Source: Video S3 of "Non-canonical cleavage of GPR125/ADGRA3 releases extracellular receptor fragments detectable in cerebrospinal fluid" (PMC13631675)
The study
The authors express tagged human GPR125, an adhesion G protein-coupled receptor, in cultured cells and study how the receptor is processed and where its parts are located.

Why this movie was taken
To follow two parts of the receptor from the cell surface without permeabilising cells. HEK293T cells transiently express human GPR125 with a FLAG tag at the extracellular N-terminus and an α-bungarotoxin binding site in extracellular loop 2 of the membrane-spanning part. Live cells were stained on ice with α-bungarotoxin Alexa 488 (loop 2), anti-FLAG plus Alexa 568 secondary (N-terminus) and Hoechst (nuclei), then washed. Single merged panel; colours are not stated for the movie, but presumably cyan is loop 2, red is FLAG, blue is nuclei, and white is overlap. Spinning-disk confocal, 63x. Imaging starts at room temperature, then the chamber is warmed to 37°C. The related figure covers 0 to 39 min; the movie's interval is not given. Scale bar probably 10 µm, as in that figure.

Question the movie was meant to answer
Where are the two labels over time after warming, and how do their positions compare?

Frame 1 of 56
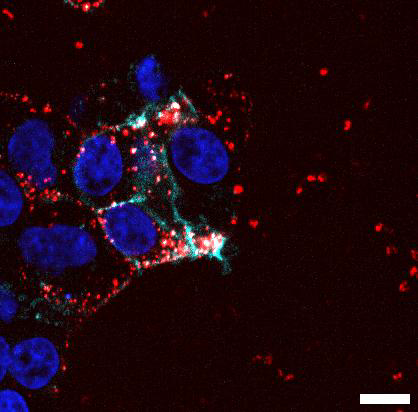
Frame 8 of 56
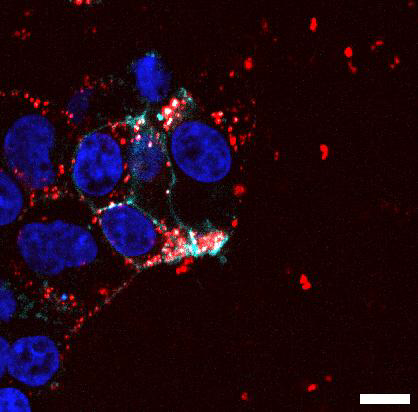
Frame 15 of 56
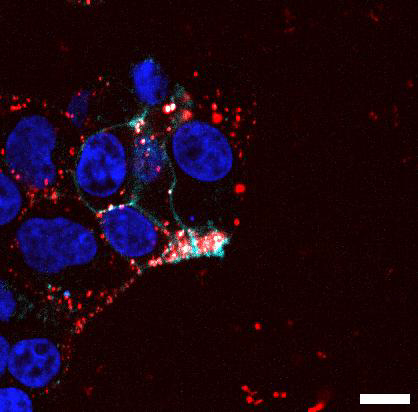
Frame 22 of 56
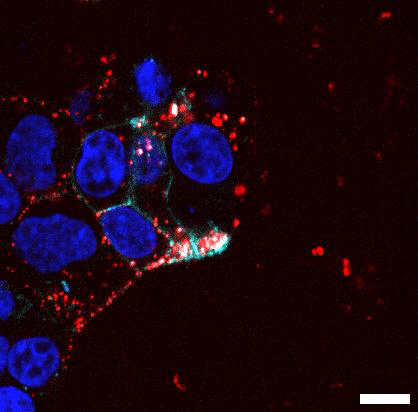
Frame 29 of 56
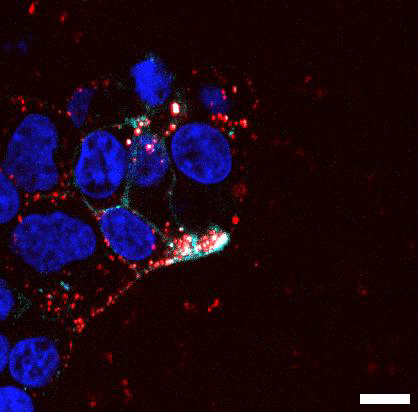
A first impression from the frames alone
Surface receptor appears to fall into two populations: clustered double-labelled receptor that clears and smooth loop 2-only label that stays. Seen: at the start both contacts carry bright double-labelled puncta on a loop 2 line. The lower contact loses most of its bright puncta by about frames 21-24, and the junction loses and regains puncta. The loop 2 line or patch remains in both places. Known: bivalent primary plus secondary antibody can cluster membrane proteins and drive their uptake, whereas bungarotoxin is monovalent. Inference: receptor that still holds its N-terminus may be cleared selectively by antibody clustering, leaving membrane-spanning part that had no FLAG to begin with. Alternatively, the N-terminus may be shed locally. In either case the surface becomes relatively loop 2-enriched without the two parts separating inside endosomes. Focus drift could contribute, but a simple focus loss should also remove the line.

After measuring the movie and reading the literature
Receptor clusters leave one contact, faint line remains
At one of eight traced cell-cell contacts, clusters carrying both receptor labels disappeared while a dimming line of membrane-part label remained; the other seven contacts, including four in a second movie field, did not show a sustained loss of one label relative to the other.

The tests that would settle the cause (z-stacks, monovalent FLAG label, blocked endocytosis) are not in these files, and the count is against a general effect: a selective fall of FLAG over loop 2 occurs at 1 of 8 traced contacts, and at 0 of 4 in the independent field.

At that one contact, between the central cell and the oval nucleus, the first reader saw correctly. Bright clusters carrying both labels lie on a loop 2 line and are mostly gone by frames 21-25. FLAG falls from 88 (frames 11-15) to 37 (21-25) and 18 (31-37); loop 2 falls from 121 to 92 and 70; the ratio drops from 0.73 to 0.26. FLAG clusters shift along the contact before vanishing, and one loop 2 spot lasts about five frames longer.

The rest is weaker. At the junction above, both labels decline largely together. The loop 2 line does not simply stay: it loses about 60% by the end. A weak FLAG ridge persists on it. FLAG/loop 2 is lower on punctum-free stretches than on clusters in all eight contacts, but stretches were chosen for low FLAG, so this is partly built in, and their ratio holds or rises with time instead of falling. A whole-membrane mask shows no loop 2 enrichment in either field.

Two causes remain close. Clusters may have been taken up or moved away. Live cells were labelled with primary plus secondary antibody, and for latrophilin, antibody patching of the N-terminal fragment that leaves the C-terminal fragment is already described (PMC12300799). But an antibody-free fusion in this paper is also punctate (Fig. S3B). Alternatively the imaged section changed: the central nucleus grew from 1015 to 1431 px just as the clusters went, then levelled off, although the oval nucleus stayed constant. An upright contact stays a line at any height whereas a cluster does not, so the surviving line does not exclude this. Local shedding is less likely, since loop 2 clusters go too, and the imaged construct is mainly full length in lysate with weak release (Fig. S4).

The source paper already reports, and by its legend plots, that the C-terminal part stays mainly at the membrane while the N-terminal part moves to vesicles or medium. Its Figure 2 image could not be opened. What is left is a single-contact example of a known kind of behaviour, and an unproven caution that unequal label pools present before warming could contribute to apparent separation.

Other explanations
1. Axial shift or cell settling/shape change takes a few puncta out of plane, about 0.4. FOR: the central nucleus next to the contact grows in section from 1015 to 1431 px by frames 21-24 and plateaus by about 25, the same period as the clearing; new nuclei enter the plane and a face-on membrane becomes an edge-on line; total nuclear area 25,060 to 31,748 px (Hoechst brightening contributes). An upright contact is a line at any height while a punctum is not, so persistence of the line does not exclude this, contrary to the first reader. AGAINST: the oval nucleus below the contact keeps its area (2900 to 2777 px by frames 25-28) and texture (0.215 to 0.197), so not a plain whole-field focus loss; in-plane sliding before loss.
2. Local N-terminus shedding or dissociation, about 0.1. FOR: FLAG ncNTF in medium of this construct (Fig. S4C); one loop 2 spot outlasts FLAG by about 5 frames. AGAINST: loop 2 puncta go too; released ncNTF from this construct is weak and its cell-associated FLAG is mainly full length (Fig. S4B-C).
3. Bleaching, display or codec, about 0.1. FOR: both channels dim; FLAG movie is blocky. AGAINST: loss is local and abrupt, FLAG elsewhere is retained.

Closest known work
Nearest: PMC12300799 (ADGRL1/PFOA, passages opened). It states from earlier work that antibodies patch the N-terminal fragment on the surface leaving the C-terminal fragment, with separate endocytosis. Same: FLAG-side clusters versus other-part background. Differs: receptor; and here clusters carry both labels, with no antibody control.
PMC13631675 (source, opened): same membrane retention of ncCTF and departure of ncNTF; differs in reading it as fragment separation.
PMC3934987 (AChR, passages opened): multivalent quantum dots on biotin-bungarotoxin crosslink receptors and drive clathrin-dependent uptake; general mechanism, different receptor.
PMC9133650 (GPR133, passages opened): antibodies to the N-terminus activate; NTF-antibody release tested, result not reached.
PMC12059339 (ADGRA3, passages opened): cites constitutive clathrin-mediated, arrestin-independent internalisation.
PMC11992563 (CD47, search abstract only): secondary antibody crosslinking gives clusters within minutes.
Left as new: only the caution that pre-existing unequal pools may contribute to apparent separation in this GPR125 assay, unproven.

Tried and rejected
General surface loop 2 enrichment: rejected. Ridge mask FLAG/loop 2 0.86 to 0.94 (field 1), 0.99 to 1.05 (field 2) (mask includes puncta just under the membrane); 7 of 8 traced contacts show no sustained fall. Smooth pool becoming more loop 2-rich: rejected, its ratio holds or rises in 8 of 8 (selected columns). Strictly FLAG-free line: rejected at the lower contact, weak FLAG ridge; at right vertical and left arc early frames FLAG is near the floor (0.03, 0.01). Lateral drift: at most 0.2 px. Spliced or repeated frames: none by frame differences. Merge red was not used for the smooth line because side lobes suggest codec crosstalk from cyan. Whole-field focus loss as the sole cause: not supported by the stable oval nucleus, but local axial change remains. Positive control: the same tracing detects the visible clearing.

